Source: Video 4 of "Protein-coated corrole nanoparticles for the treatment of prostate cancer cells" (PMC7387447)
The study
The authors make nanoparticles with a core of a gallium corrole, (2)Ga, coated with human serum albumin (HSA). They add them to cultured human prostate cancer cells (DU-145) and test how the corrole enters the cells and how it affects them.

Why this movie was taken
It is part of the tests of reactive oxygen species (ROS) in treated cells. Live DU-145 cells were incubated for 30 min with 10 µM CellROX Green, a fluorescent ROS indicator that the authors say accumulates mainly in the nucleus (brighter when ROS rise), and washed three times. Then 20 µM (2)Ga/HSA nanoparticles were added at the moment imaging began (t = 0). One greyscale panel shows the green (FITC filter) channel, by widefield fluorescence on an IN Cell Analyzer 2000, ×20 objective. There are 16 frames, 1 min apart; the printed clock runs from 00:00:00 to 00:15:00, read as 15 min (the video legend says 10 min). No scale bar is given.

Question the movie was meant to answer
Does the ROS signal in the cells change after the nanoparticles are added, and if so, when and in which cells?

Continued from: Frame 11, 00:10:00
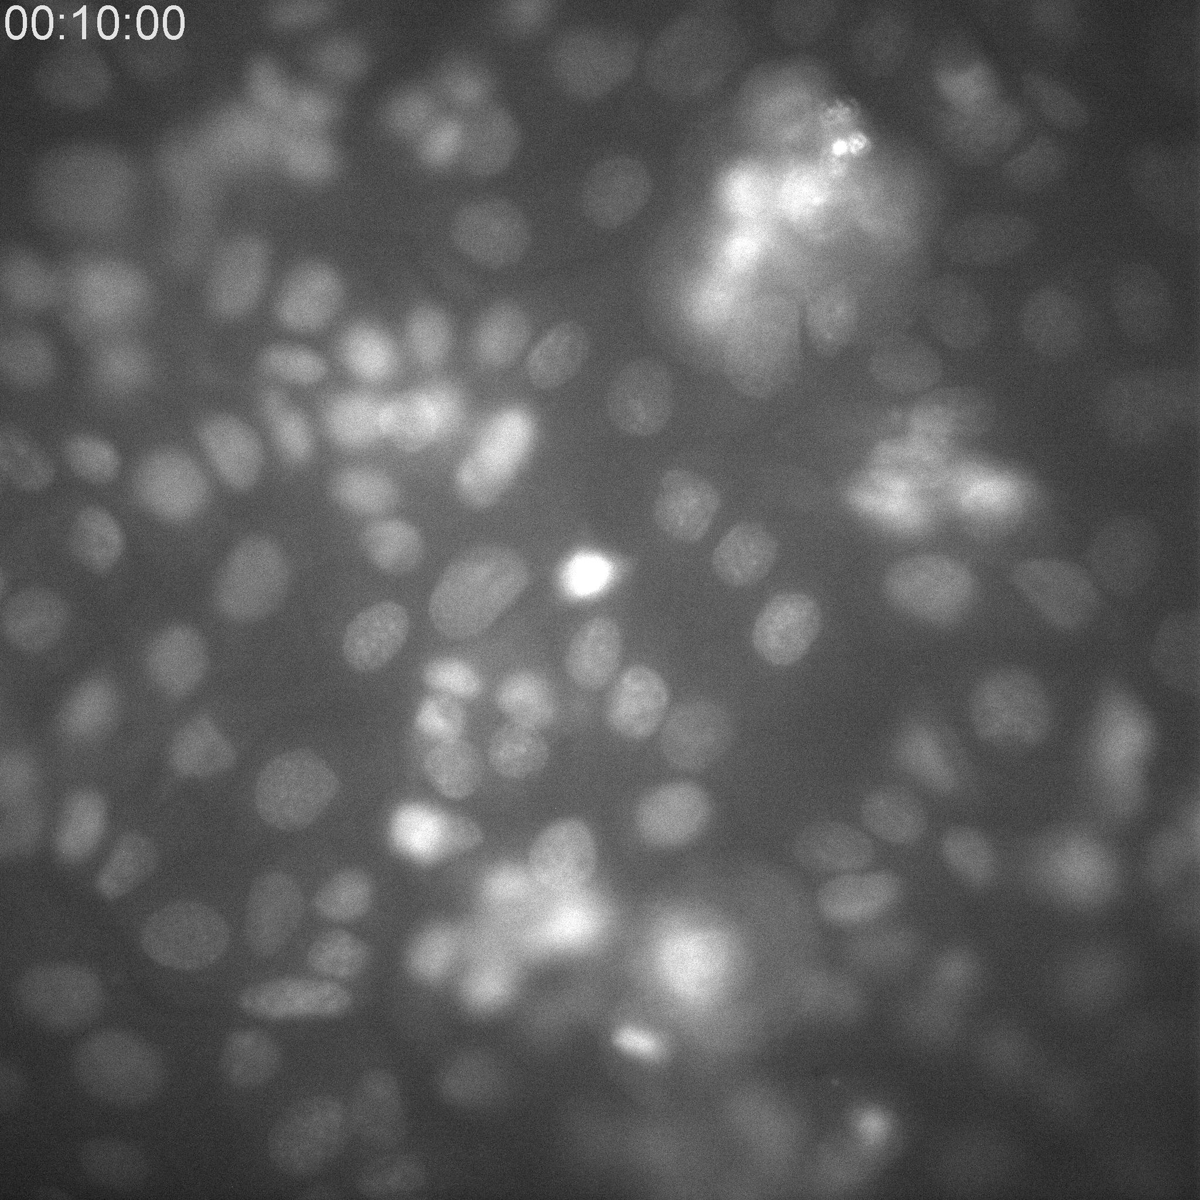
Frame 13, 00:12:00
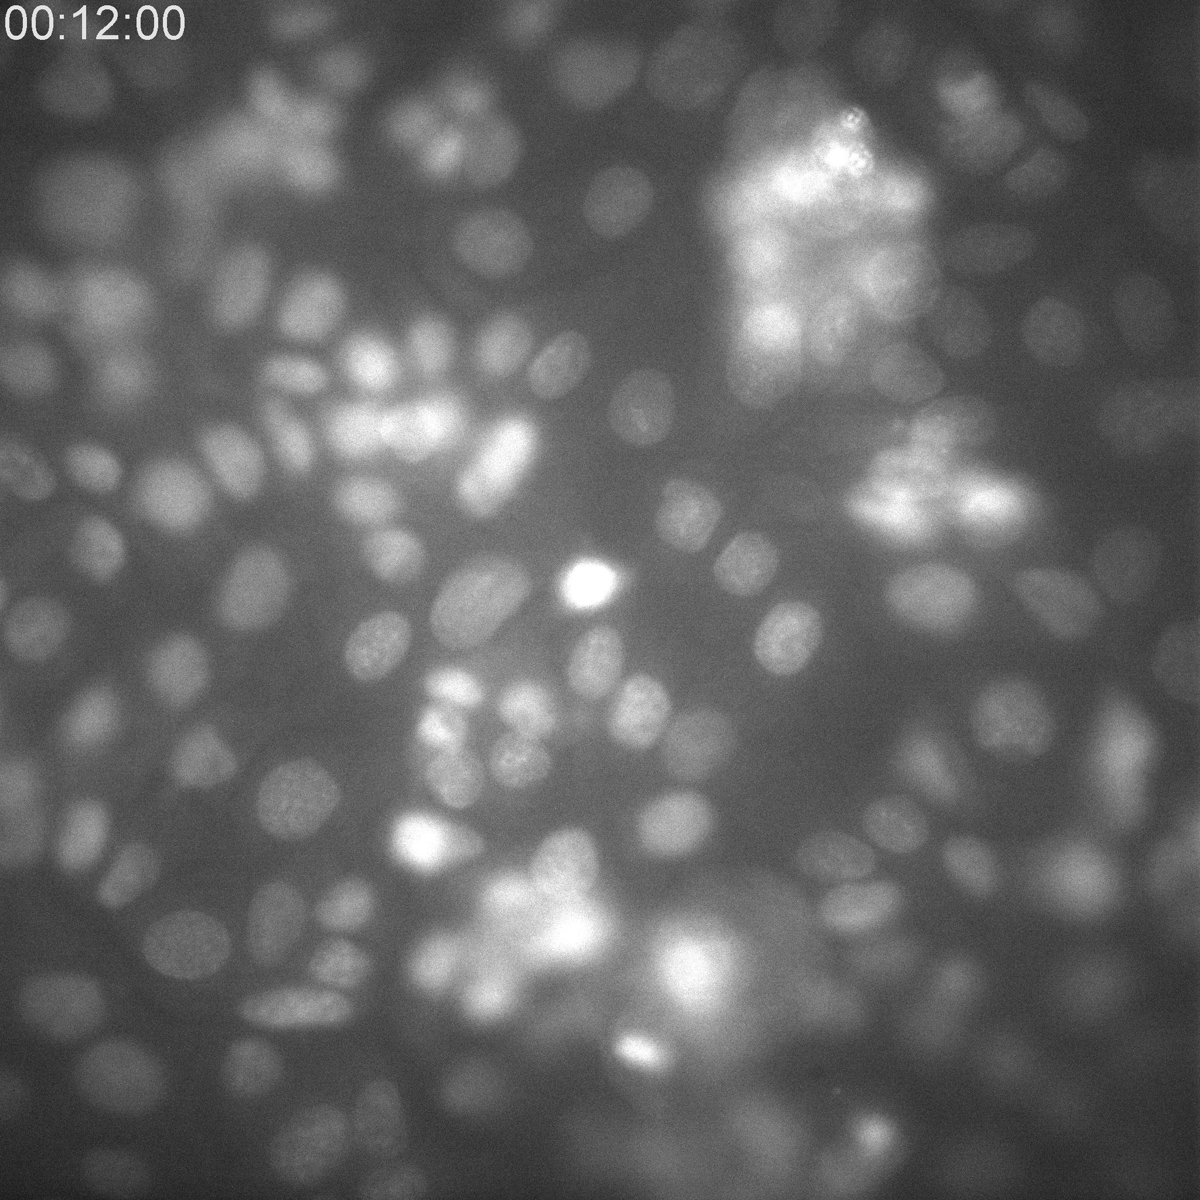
The DU-145 layer keeps adding oxidised CellROX Green at the same steady pace through eleven and twelve minutes, with no burst and no clear plateau: nuclei gain about another quarter above their surroundings. The elongated cell beside the upper-left group and the bright cell above the lower group gain most visibly, while dim nuclei nearby rise less in absolute terms. In proportion, however, dim and bright nuclei are rising alike, so the larger gain of the bright ones needs no weaker antioxidant reserve. A common stimulus acting on cells that differ in dye loading, DNA content or chromatin density would look the same. The spaces between cells lighten again, so part of the visible rise remains shared haze.

Attached nuclei still show no visible condensation or fragmentation. The large clump, by contrast, rearranges: its side arm draws in and rounded, nucleus-sized bodies become clearer within it, strengthening the loose-cell reading. A bright lobe now overlies the upper part of the oval body beneath while its lower part stays dimmer, supporting overlying light rather than local ROS there.

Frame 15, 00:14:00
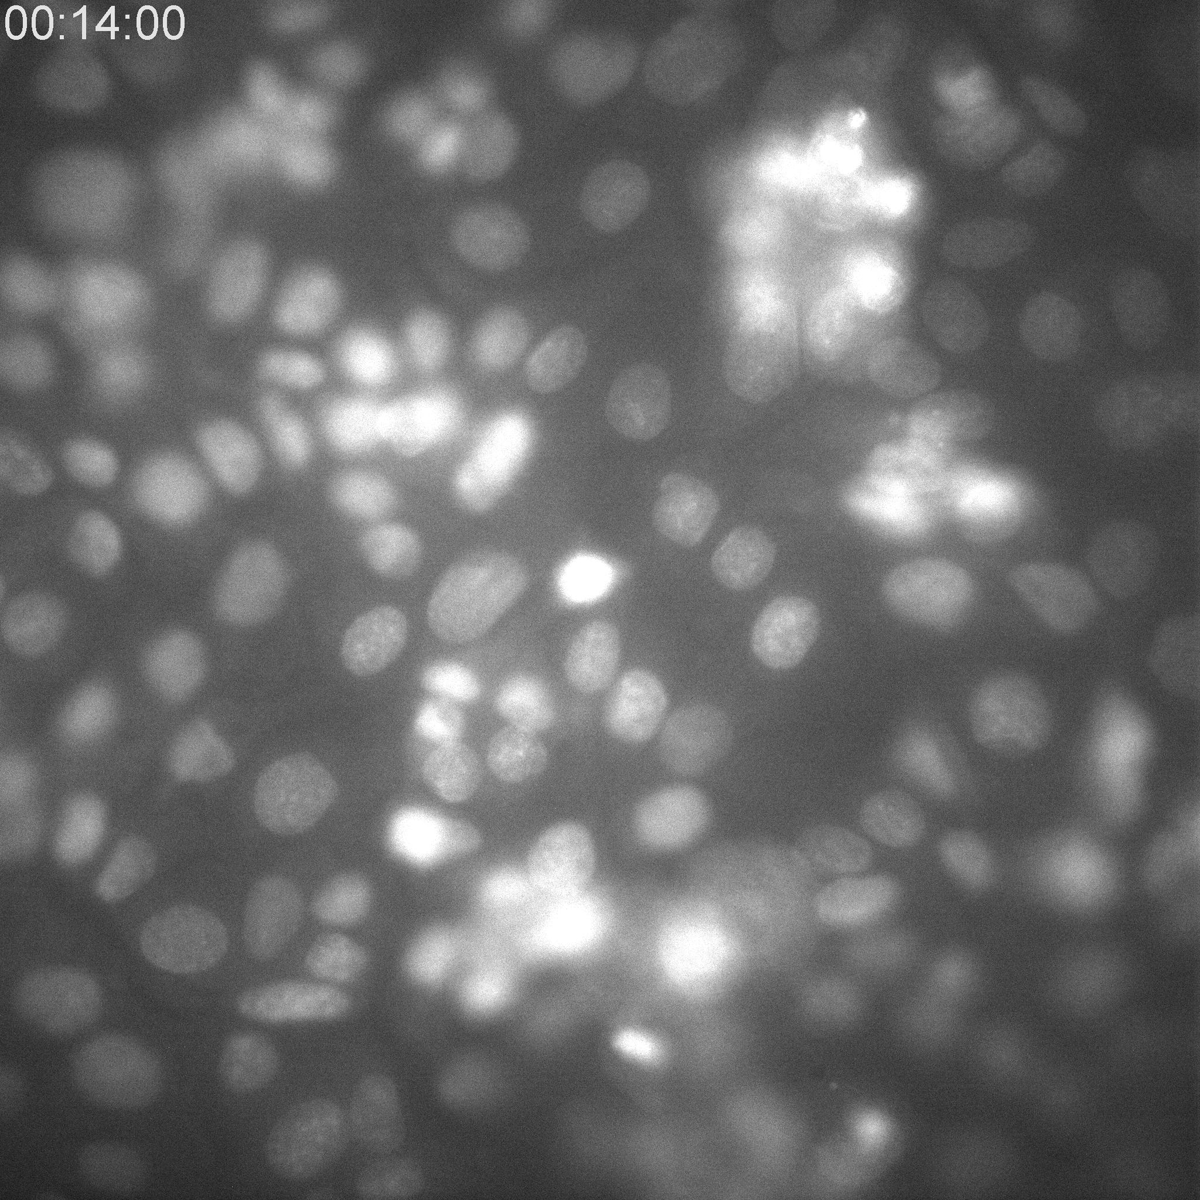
The attached DU-145 cells are still adding oxidised CellROX Green at thirteen and fourteen minutes, but the climb has slowed: each minute now adds roughly half of what it did before. Lower ROS production, recovering antioxidants, bleaching or a shrinking supply of unoxidised dye could each do this, and the movie cannot separate them. The elongated cell beside the upper-left group and the bright cell above the lower group gain again, but both are now at the display limit, like the compact central cell. The slowing also shows in dim and mid-bright nuclei well below that limit, so it is not merely clipping. Nuclei remain oval and mottled, as expected if any lethal damage takes longer than these minutes to show.

In the large clump, bright lobes emerge along one side while the lower lobe draws back, leaving more of the oval body beneath as dim as ordinary nuclei. The mass beside the lower group also shifts its core and halo. Both changes reflect loose cells moving, so neither is good evidence of a local ROS burst.

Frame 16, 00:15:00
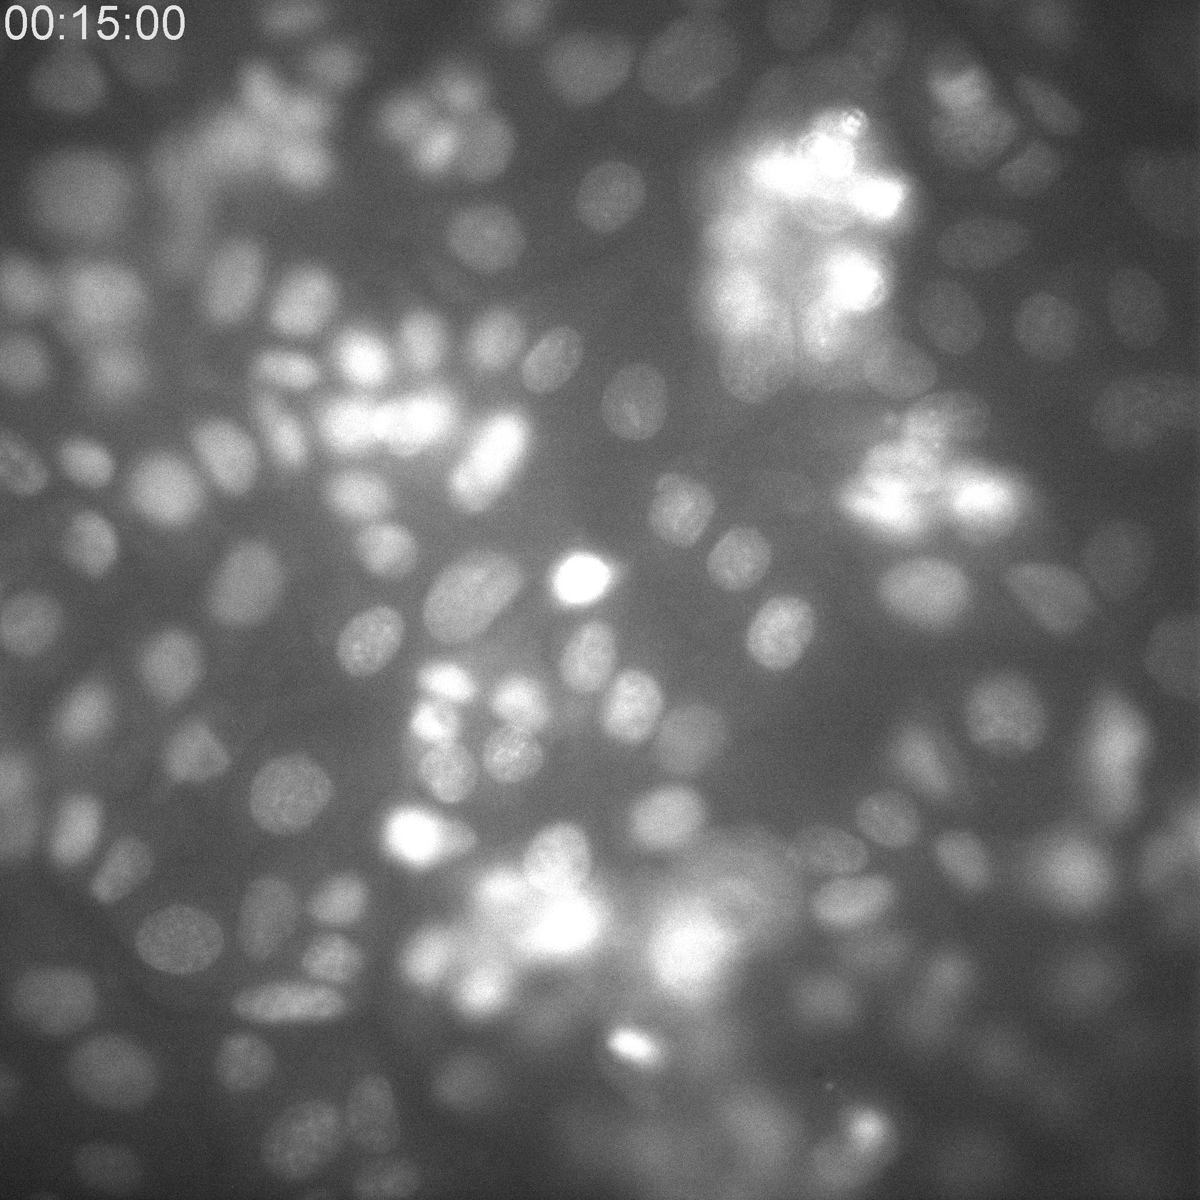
The attached DU-145 cells end the recording with much more oxidised CellROX Green than they began with, and the last minute still adds a little: nearly all measured nuclei step up again, at the slower pace of thirteen and fourteen minutes. They remain oval and mottled with no new condensation. The large clump leans sideways relative to the nuclei beneath it and its tip specks turn ring-like again, while the mass beside the lower group spreads a wider blur. Both still behave like loose material.

Over the whole movie, nuclear signal above the surroundings rises about sixfold, partly because nuclei also come into focus. It is flat to two minutes, starts up at three, climbs steadily from about six to twelve and then slows without stopping. The late start argues against steady basal ROS or constant light alone, because either should have filled the persistent dye pool from the first minute. A stimulus arriving with the nanoparticles fits better, but this movie has no untreated or illumination control to prove it. Whether these cells later die cannot be judged here.

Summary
DU-145 cells constantly make ROS and clear them with antioxidants. CellROX Green, once oxidised, binds DNA and persists, so nuclear brightness records accumulated oxidation, and its slope is the better guide to the ROS level at that moment. At 0 min most nuclei are faint, with a few compact cells already bright. The attached layer stays at baseline through 2 min. A layer-wide gain starts at 3 min, speeds up to about 6 min, climbs steadily to 12 min and then continues at about half that rate to 15 min. Isolated and crowded cells start together and gain by similar proportions, as expected if a stimulus reaches the whole layer. Corrole entry could provide it: uptake is not visible here, but a companion recording at the same dose shows corrole inside DU-145 cells within one to two minutes. Nuclei keep their oval shape and size, without visible new condensation or fragmentation, so no nuclear collapse accompanies the rise. Bright masses arriving at 2 and 6 min are probably floating, loosely held cells, so their sudden appearance is not evidence of a ROS burst.

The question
Mostly answered. The ROS signal rises after nanoparticles are added: none at 0–2 min, a start at 3 min in nearly every measured attached cell, and about sixfold over local background by 15 min. Absolute gains are largest in cells already bright, but from 4 to 15 min dim and bright nuclei alike gain about fourfold. Improving focus inflates the early change, but groups that stay blurred brighten too. The movie does not itself show that nanoparticles cause the rise, having no pre-addition series, untreated control or illumination control. The flat first two minutes argue against basal ROS or light alone. Companion recordings, with a calcium dye, lend support: 20 µM particles trigger a calcium surge at about two to four minutes, whereas albumin alone gives none. A matching CellROX control is still needed.

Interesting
1. Neighbouring cells end with very different signals, yet rise by nearly the same fraction, so the differences were mostly set before treatment, perhaps by dye loading, DNA content or chromatin density. That argues against widely different antioxidant reserve as the main cause, but does not exclude it. Track fractional gain per nucleus alongside a DNA stain and glutathione probe, with and without antioxidant.

2. The order of events suggests a chain: corrole enters within one to two minutes, calcium surges at two to four, and oxidised dye starts to build at three. These come from separate recordings, so the causal order is a guess; corrole excited by imaging light could also produce ROS directly. Image calcium and ROS together, buffer calcium, vary light dose, and compare albumin alone.

3. The climb slows after 12 min, even in nuclei well below the display limit. Lower ROS production, antioxidant recovery, bleaching or exhaustion of unoxidised dye could explain it. Adding an oxidant such as menadione at 15 min would show whether unused dye remains. The floating clumps, which contain nucleus-sized bodies brighter than most attached nuclei, are probably detached cells; a viability dye would test whether they are dying.

